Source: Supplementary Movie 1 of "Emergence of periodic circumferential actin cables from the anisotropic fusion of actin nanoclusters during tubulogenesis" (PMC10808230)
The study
The authors image the actin network under the apical (luminal) membrane of Drosophila embryonic tracheal cells while the tube lumen expands, and use RNAi and simulations to ask how this network is organised.

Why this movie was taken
It is part of the basic description of actin in living stage 15 embryos without RNAi. Tracheal cells express lifeact::GFP (btl>lifeact::GFP; green, reports F-actin). It is fast Airyscan confocal imaging, by the methods a maximum projection of three sections 0.3 µm apart with bleach correction. After a title card come short clips taken every 10 min, at -40, -30, -20, -10 and 0 min; 0 min is a reference time the authors set from the actin pattern. Each clip has 50 frames, 0.32 s apart (about 15 s). The printed clock is in seconds and appears to count within a clip; whether it restarts in each is not confirmed. Scale bar 2 µm. The tube axis direction is not labelled in the frames seen.

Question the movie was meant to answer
What does the apical actin pattern look like, how does it behave over seconds, and does it differ between the time points?

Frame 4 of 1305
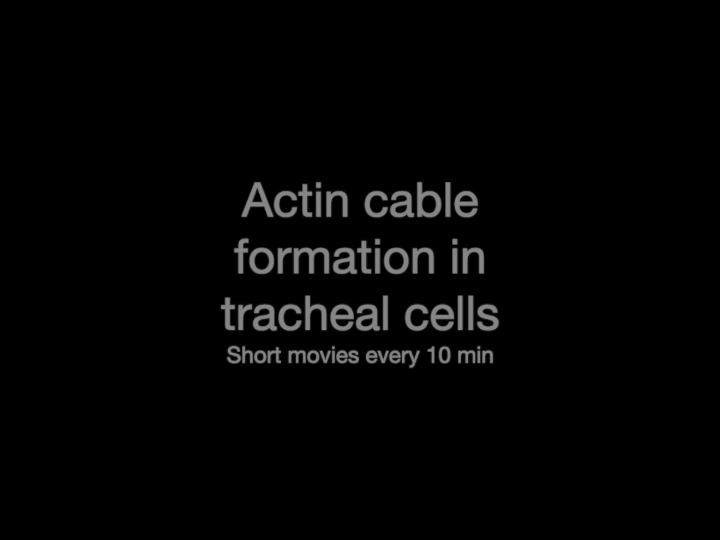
The Drosophila trachea is a network of epithelial tubes whose cells turn their apical membranes inward around a shared lumen. By stage 15 the cells have stopped dividing, so the tube grows as each cell reshapes and enlarges its apical surface while the lumen fills with secreted chitin matrix. Just beneath that membrane lies a thin F-actin cortex, built by nucleators such as formins, joined by crosslinkers and pulled on by myosin II, and it meets the denser actin at the cell junctions. In other work, this cortex in the main tracheal tubes becomes parallel cables running around the circumference, which later match the ridges (taenidia) of the cuticle that keep the tube from collapsing.

Lifeact::GFP, made only in tracheal cells, will report where F-actin is concentrated, though it cannot show filament polarity or force. Fifteen-second bursts should catch filaments and clusters moving, merging or turning over, while the 10-min steps from -40 to 0 min should show whether the overall pattern changes.

No cells are visible yet: this is the title card, and its words "actin cable formation" are the authors' reading. The starting state of the cortex, and whether it is disordered at first, remains to be seen.

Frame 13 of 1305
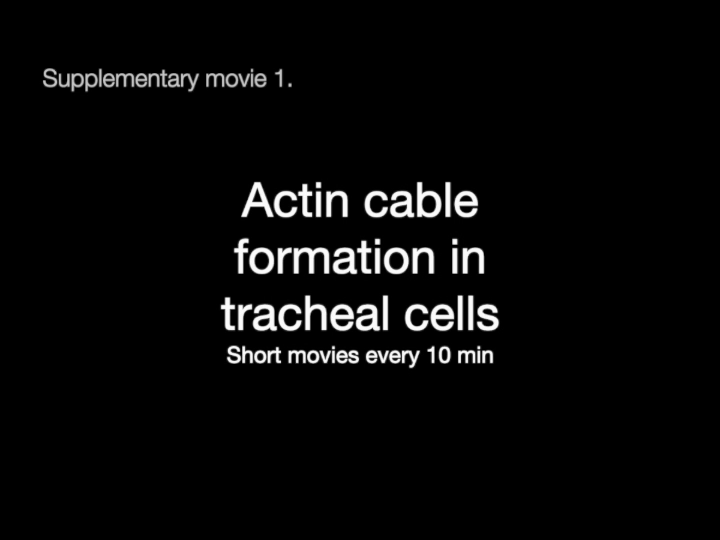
The tracheal cells are still not in view; only the title card has come up fully, so this interval says nothing yet about the apical actin cortex, and the starting pattern at -40 min remains open.

The card's "short movies every 10 min" does set a limit on what can be concluded later. Actin in cell cortices typically turns over within seconds to a minute or so in other systems, so individual filaments seen in one 15-second burst will probably have been replaced before the next. Within a burst we can hope to follow particular actin structures as they move, join or vanish; between bursts we can compare only the pattern the cortex maintains. If cables appear between two clips, the steps that built them will have to be inferred, for example from whether clusters or short filaments are seen fusing within the clips.

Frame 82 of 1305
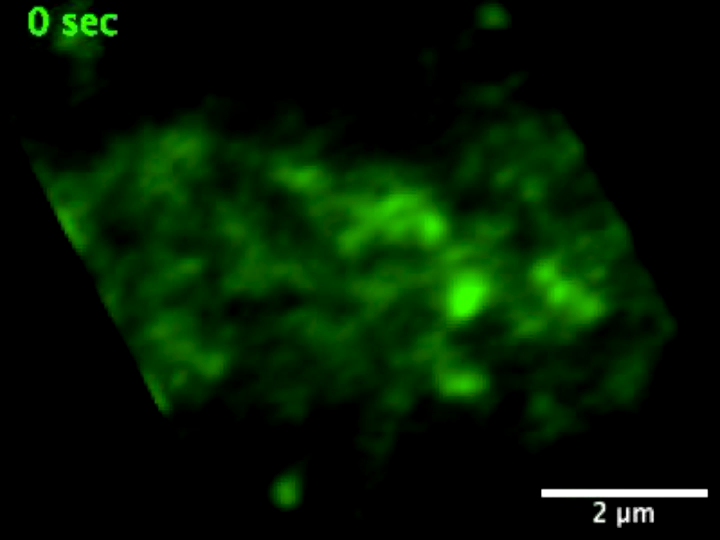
The tracheal cells' apical actin comes into view as a patchy cortex without clear cables. Lifeact::GFP shows a dim, uneven mesh with weakly labelled gaps, short streaks and several much brighter F-actin clusters. The strongest cluster is about half a micrometre across, and others join into patches about 1 µm long. Some streaks lie at similar slants, but none forms a continuous line across the surface and no regular spacing stands out, so any shared alignment is weak.

This is presumably the -40 min clip, since "0 sec" is the clock within the clip and not the 0 min reference. The clusters could be sites of filament nucleation or actin gathered by crosslinkers and myosin; endocytic patches or bits of junctional actin caught in the projection are also possible. One still cannot separate these. Clusters that appear and fade in place would favour local assembly and disassembly, whereas clusters that travel and merge would favour gathering of existing actin. The straight side edges are image borders, not cell junctions.

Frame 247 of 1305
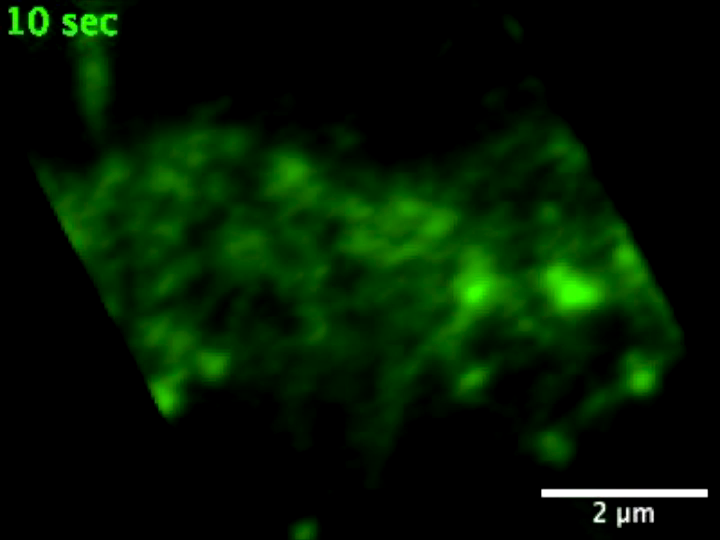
The cortex 40 min before cable formation, now confirmed by the caption, remodels within seconds without becoming ordered. The weak mesh between the clusters changes its streaks and gaps every second or two, faster than a stable scaffold would, so filaments are probably turning over or being jostled, though movement through the thin imaged depth could add to this.

The clusters last longer. The brightest stays almost in place for all 10 s. Beside it, a row of three small spots becomes one dominant cluster within about a second and persists, with a satellite separating and rejoining. That suggests existing actin is being gathered, but unequal growth and loss of the spots would look similar. Another spot dims in place by about a quarter over the first 4-6 s and then holds as a weaker focus, while one brightens at the opposite border, favouring local assembly and disassembly. Both processes may therefore operate.

Thin actin-rich processes outside the main cortex may be protrusions or junctional actin; they are not evidence of cables.

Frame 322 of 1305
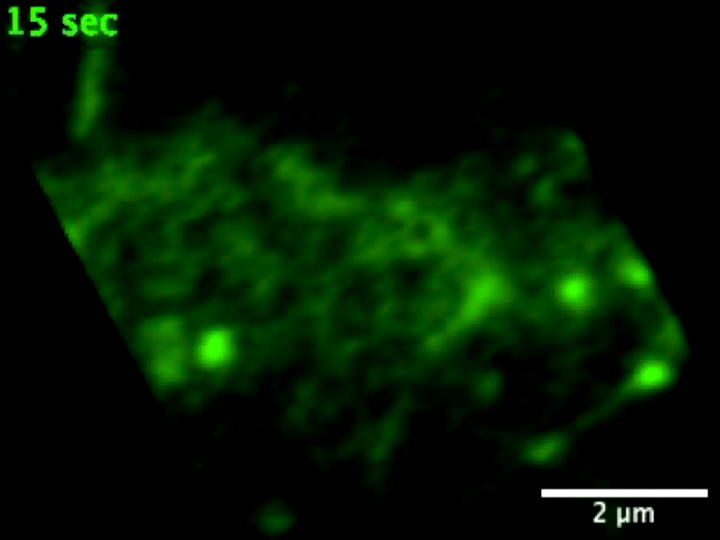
The tracheal cell cortex now shows actin clusters being brought together, the clearest evidence so far for gathering of existing actin. At one end of the imaged surface, two F-actin clusters start about 0.7 µm apart. The outer one moves inward by roughly 0.5 µm while the inner one hardly moves, a curved lifeact::GFP bridge joins them by 12 s, and they become one elongated, brighter cluster by 13 s and a compact round one by 15 s, which itself shifts about 0.25 µm further into the cortex. Because the two remain distinct until they join, fusion fits better than one simply fading. Myosin pulling or crosslinker-driven cohesion could probably do this. Total signal in the pair also rises by about a third as they join, so new polymerisation, a focus shift or actin entering from the cropped border probably contributes.

Other long-lived clusters reorganise in place. The dominant cluster that formed from three spots breaks up and dims by 13 s, then returns as a smaller, round spot. The originally brightest one beside it loosens into a slanted streak about 1 µm long.

The mesh keeps changing without forming parallel cables. Over this 15 s, fusion produces foci rather than lines; whether it later contributes to cables is still open.

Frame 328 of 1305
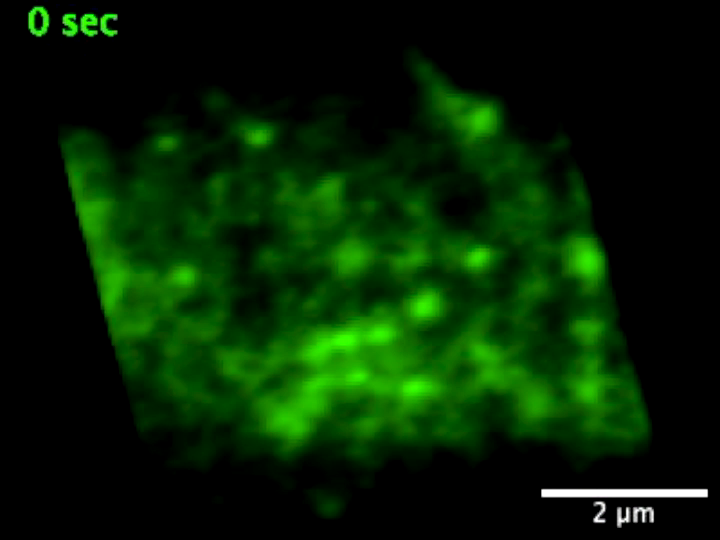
The tracheal cortex is seen here at a later stage, presumably -30 min, because the clock has restarted at 0 s. This settles that it counts within each clip. Ten minutes separate the two views, so none of these F-actin clusters can be matched to earlier ones, and the merging seen before cannot be linked to this pattern.

The cortex now holds more lifeact::GFP clusters, most 0.3-0.5 µm across, over a still irregular mesh with weakly labelled gaps. Several clusters line up and partly join into a slanted row just over 1 µm long, with a second, more broken row about half a micrometre away. These could be early cable segments, made by clusters linking end to end, but chance neighbours or nearby junctional actin would look similar in one frame. Elsewhere the clusters remain scattered, so no cable array exists yet. Brightness alone cannot show more actin, since depth and display scaling may differ. If the rows last or lengthen over the coming seconds, the cable reading gains support.

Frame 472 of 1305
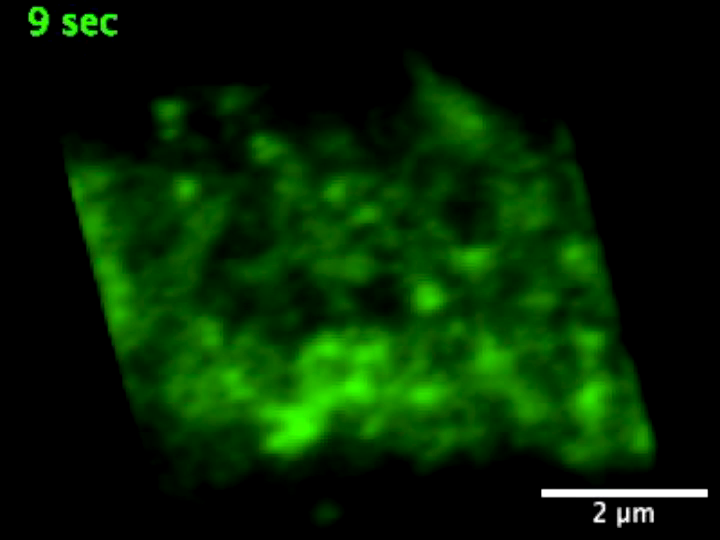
Thirty minutes before cable formation (the caption confirms the stage), the cortex moves and gathers F-actin over seconds, but its linear rows do not last. The two slanted rows seen at 0 s lose their outlines by 2-4 s and become a branched patch, which then brightens into a compact mass at one end by 7-9 s. This weakens my early-cable reading: linked clusters can collapse into aggregates as well as extend into lines.

One cluster travels about 1 µm across the mesh in the first 6 s, roughly 0.2 µm/s, then slows, while another less than 3 µm away stays nearly fixed. Whole-tissue drift therefore cannot explain the movement. Myosin pulling or cortical flow is plausible, although assembly at the front with loss behind would look similar.

In the mesh beside it, fine streaks briefly share a slant at 6-7 s, then become spots and gaps. Local alignment may thus arise, but it is not yet stabilised, perhaps for lack of sufficient crosslinking.

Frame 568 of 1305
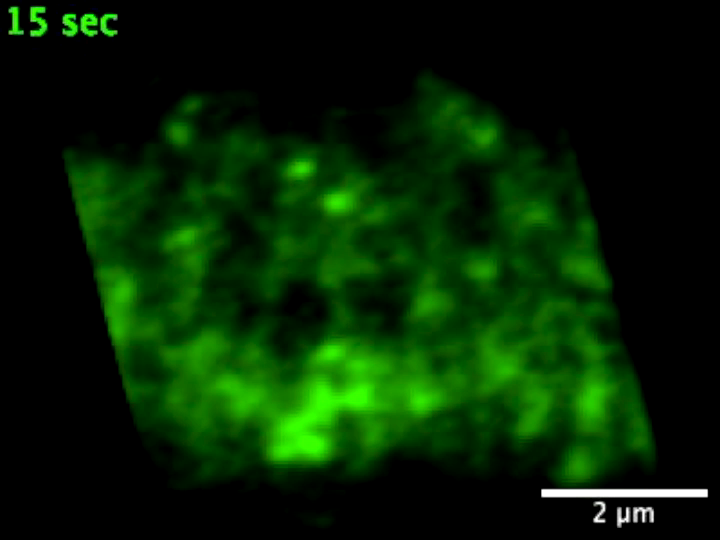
Thirty minutes before cable formation, the cortex ends this burst without stable cables. Its largest F-actin aggregate has instead become the most durable structure. The slanted, branched mass keeps its overall outline from 9 to 15 s while bright lifeact::GFP patches shift inside it, so local turnover or internal rearrangement probably continues within a crosslinked framework.

Smaller clusters behave differently. One holds its position to the end but dims steadily from about 11 s, losing roughly a third of its brightness, which favours gradual local disassembly, though a slow shift out of the thin imaged depth is possible. Another appears to move about 0.45 µm, mostly between 10 and 12 s, toward a nearly stationary neighbour. Their separation falls from nearly 1 µm to about 0.6 µm, but they do not fuse. Uneven pulling could explain this, as could replacement by a new cluster.

Two actin-poor gaps beside the aggregate, separated by a thin bridge, persist for about 5 s, so here the mesh is not remodelling everywhere within a second or two.

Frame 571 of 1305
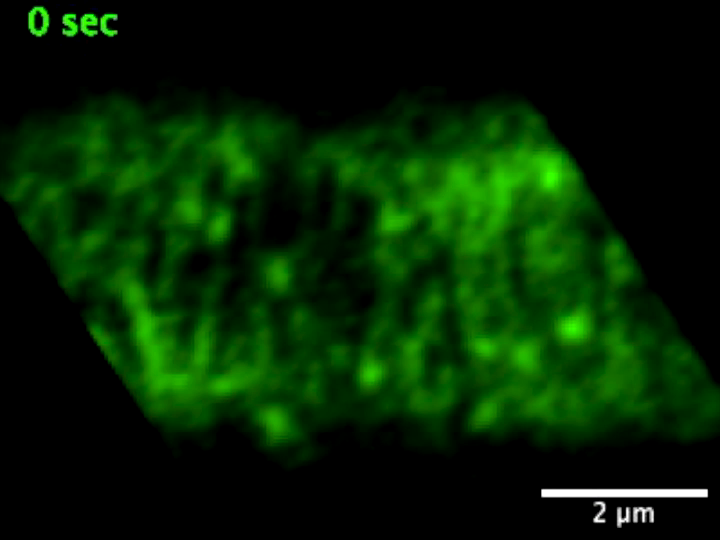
The tracheal cortex now shows its first alignment spread over several micrometres: F-actin forms short streaks sharing a rough direction, in what is presumably the -20 min view because the clock has restarted. Faint streaks separated by actin-poor gaps appear in several places. They run across the long dimension of the imaged strip, which would be circumferential if that dimension follows the tube, but this is unconfirmed. The short-lived rows at -30 min lay mostly along the strip instead, so this array does not look like a simple extension of them.

The brightest streak, about 1.4 µm long, lies near one margin and meets a brighter band. It is tilted roughly 30° from the common direction, so it may be part of a larger structure such as junctional actin; the shorter streak 0.6-0.7 µm from it fits the common direction better.

The streaks are broken, unevenly spaced and mixed with round clusters, so they look like cable precursors rather than a finished array. Crosslinkers and myosin could be bundling filaments along a favoured direction. The build-up happened unseen in the ten-minute gap, and this is another view, possibly of a different region. At -30 min rows collapsed within seconds, so whether these persist is the test.

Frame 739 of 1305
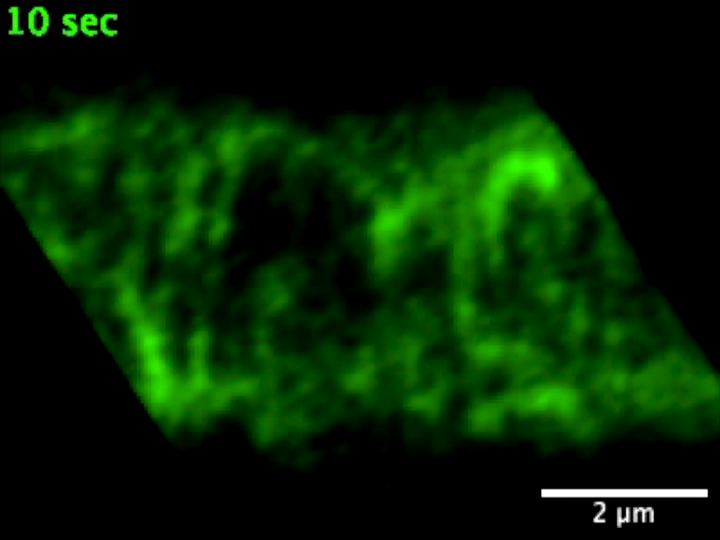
Twenty minutes before cable formation (the caption confirms the stage), the cortex holds linear F-actin for many seconds, unlike the rows that collapsed at -30 min. The short streak near one margin lasts all 10 s in the common direction, so the precursor reading gains support; its brighter, tilted neighbour also lasts, but may be part of another structure. Crosslinking or anchoring at the bright band probably stabilises them.

New lines also emerge. Two clusters are replaced by paired, roughly parallel streaks about 1 µm long and 0.5 µm apart, clear from 5-7 s. Meanwhile several round clusters dim, including the brightest isolated one. Clusters may be drawn out into filaments or feed them subunits, but independent loss and assembly would look similar.

Alignment is not the only outcome: the diffuse patch at the opposite end condenses into a bright arch by 8-10 s, with a thin straight line beside it. Between these regions the mesh loses its faint streaks and about a quarter of its lifeact::GFP signal while the whole field barely changes, leaving an actin-poor gap. Bundling could drain it, although local disassembly or a local focus change is possible. The array remains patchy.

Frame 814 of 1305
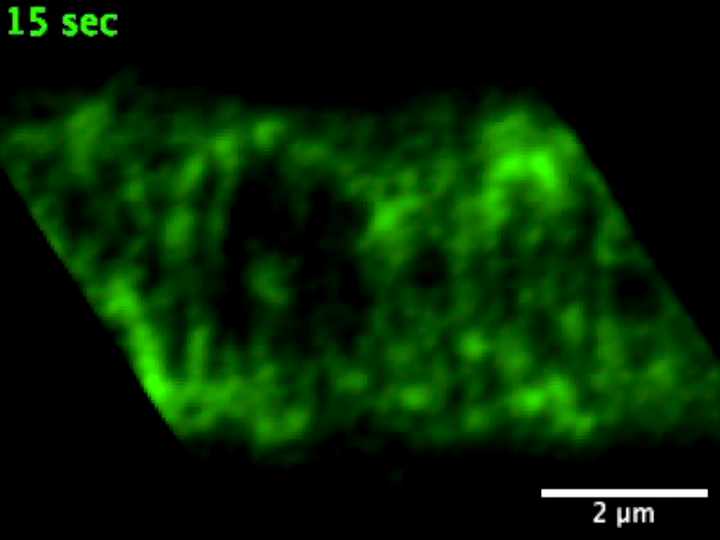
Twenty minutes before cable formation, the cortex stabilises linear F-actin only in some places. The short streak near the margin survives the full 15 s, which fits anchoring or dense crosslinking there. The bright tilted streak beside it also persists, but the imaged strip now cuts close alongside it, so its full shape is unknown. The paired streaks keep their positions, but by 15 s one is beaded and the other thin and faint.

The line beside the arch, about 1.4 µm long, is less stable. It fragments by 11-12 s, is whole again by about 13 s, when it runs to a round cluster near its far end, and is mostly lost by 15 s. That cluster had already appeared at 10-11 s and stays almost fixed, so it is not simply what the line left behind. Filaments may grow from or be held by this focus, or may merely disassemble around a more stable crosslinked site.

The actin-poor gap, about 1.5 µm wide, persists and deepens around a small remaining cluster, ending with little more than half of the signal it had at 0 s. Because the adjoining paired streaks do not brighten, my suggestion that bundling drained it is weakened; local disassembly or a surface leaving the imaged depth fits at least as well.

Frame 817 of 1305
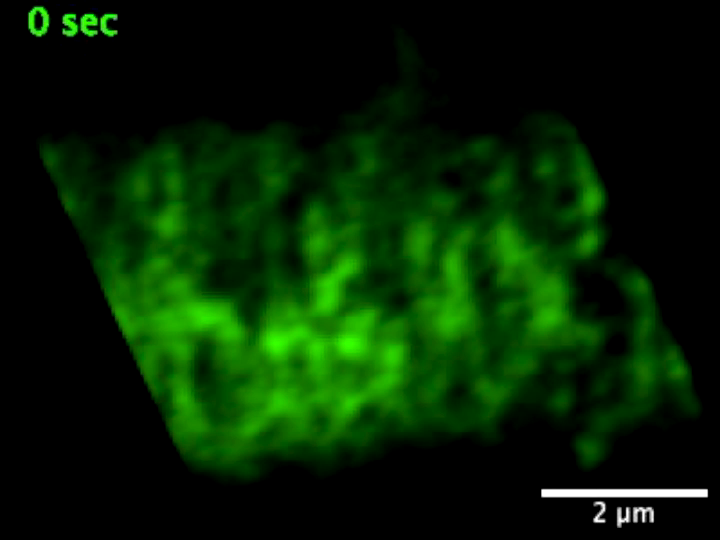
The tracheal cortex now carries more of its F-actin in side-by-side bands, presumably in the -10 min view because the clock has restarted. Four or five lifeact::GFP bands, most 1-1.5 µm long, run roughly across the strip's long dimension, in the same general direction as the -20 min streaks. They now occupy the middle of the surface as well as one margin. This fits progressive bundling and alignment, though the assembly happened unseen and this may be another patch of cortex.

The array is still immature: the bands are kinked or beaded, 0.4 to over 1 µm apart, and none crosses the whole surface. Several end at or near a dense, branched actin meshwork, including a bright band running roughly at right angles to them. That meshwork could be junctional actin anchoring the bands, or cortex not yet sorted into cables. Clusters aligning end to end could explain the beading, as could uneven bundling along filaments. Whether the bands straighten, join or collapse within this burst should help separate these.

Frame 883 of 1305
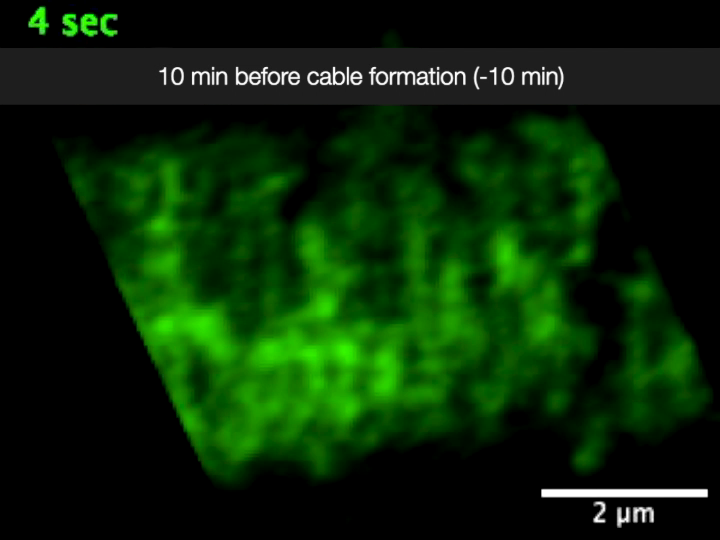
Ten minutes before cable formation, as the caption confirms, the tracheal cortex keeps its bands in place while remodelling F-actin within them. The central band and the group nearer the far end hold their positions and common direction for 4 s, whereas the rows at -30 min had lost their outlines by then. This fits a more crosslinked or anchored network, although the marginal streak at -20 min was also durable.

The band near one end shows this best. It alternates between separate beads and a joined streak, and by 3-4 s a beaded line about 1.8 µm long reaches the dense meshwork. Linking of neighbouring clusters along a shared track could produce this; so could filament growth between them, or fluctuating bundle density or depth. Because the beads separate and rejoin, lasting fusion is not shown.

The meshwork also stays put, with its bright crosswise band largely intact, consistent with an anchor but no proof of one. Short streaks now seen inside it run with the bands, but their spacing is near the resolution limit, so sorting into cables remains tentative.

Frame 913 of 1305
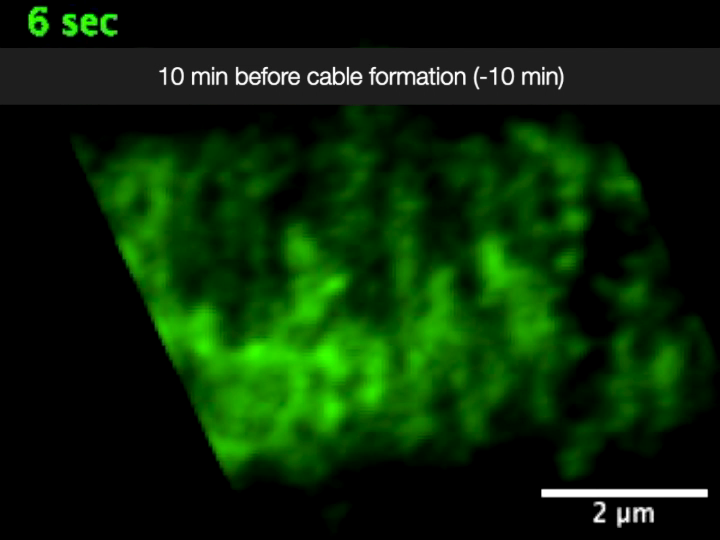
Ten minutes before cable formation, the tracheal cortex keeps the common direction and rough spacing of its F-actin bands while their substructure changes within a second or so, which suggests that alignment outlasts any one arrangement of filaments. The band beyond the central ones goes from two beads at 4 s to a more continuous slanted streak about 1 µm long by 5-6 s. In the central band, the upper cluster stays round while the lower one, compact until about 5 s, loosens into a streak angled off the band. Crosslinked filaments sliding, or growing and shrinking between fixed sites, could do both.

The beaded line near one end is less durable: its lower half loses roughly a third of its signal between 3 and 6 s. The imaged strip slides by about 0.4 µm in these same seconds, bringing its border close to this line, so a change of view may contribute as well as real disassembly. The bands farther from the border keep their places through the slide. The crosswise band flickers but remains, so it could still be an anchor; the streaks within the meshwork keep changing between lines and spots, so sorting there is still unproven.

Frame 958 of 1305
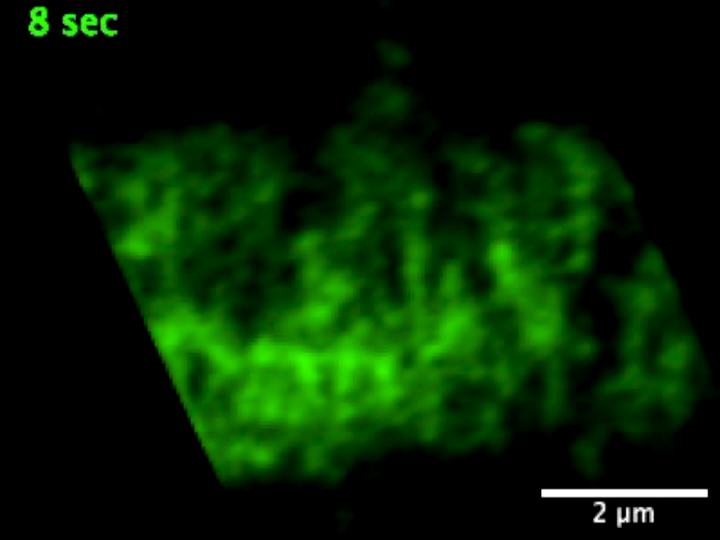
Ten minutes before cable formation, the tracheal cortex sharpens one of its weaker bands into the most cable-like structure of this burst. A faint, diffuse streak in the middle of the surface becomes, from about 6.5-7 s, a narrow F-actin line roughly 1.3 µm long with actin-poor gaps on either side, and it keeps its course to 8 s. The line was already there, so it tightened more than it extended. Crosslinkers drawing nearby filaments into a bundle could do this, as could new polymerisation along it or a slight focus change.

Actin builds up crosswise at the same time. The bright crosswise band persists, and from about 6 s a slanted arm brightens beyond its end, past the foot of this line, until by 8 s the line rises from a nearly continuous actin-rich track. Local assembly or gathering of meshwork actin could form it, and it may help anchor the line, but no pulling is shown.

The neighbouring bands do not follow in step. The central band compacts briefly, then dims and spreads, while the slanted streak gathers into a round cluster at its upper end by 8 s and soon reconnects to a streak. Consolidation is therefore local and partly reversible. The bands shift together by only about 0.1 µm, probably tissue drift, so their spacing survives.

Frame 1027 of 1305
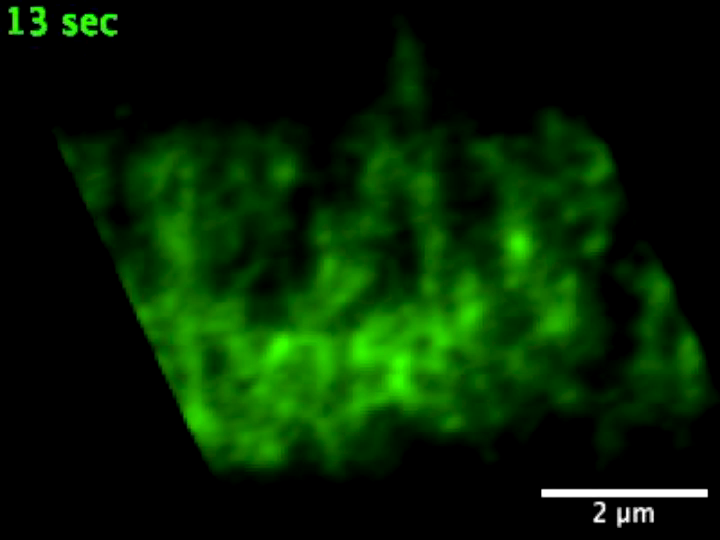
Ten minutes before cable formation, the tracheal cortex keeps its narrow middle F-actin line for another 5 s, so its tightening was more than a flicker. It stays traceable between actin-poor gaps, though beaded by 13 s.

A second line forms near the end where the beaded line was lost. A cluster beside a faint track fades, and from about 11 s the track strengthens into a streak roughly 1.5 µm long that reaches the meshwork. Actin may have spread or been recruited along a surviving track, although local disassembly and new polymerisation would look alike. The imaged strip has by now slid partly back here, so part of the earlier loss may also have been one of view.

The slanted streak goes the other way, resolving into two foci, the upper one bright and round from 11 s. The crosswise band breaks at moments into short streaks running with the bands, then into bright clusters, yet its mean signal and course, including the arm past the middle line, hold throughout. It looks like an actin-rich zone that is remodelled internally; that could be dynamic junctional actin or cortex not yet sorted into cables.

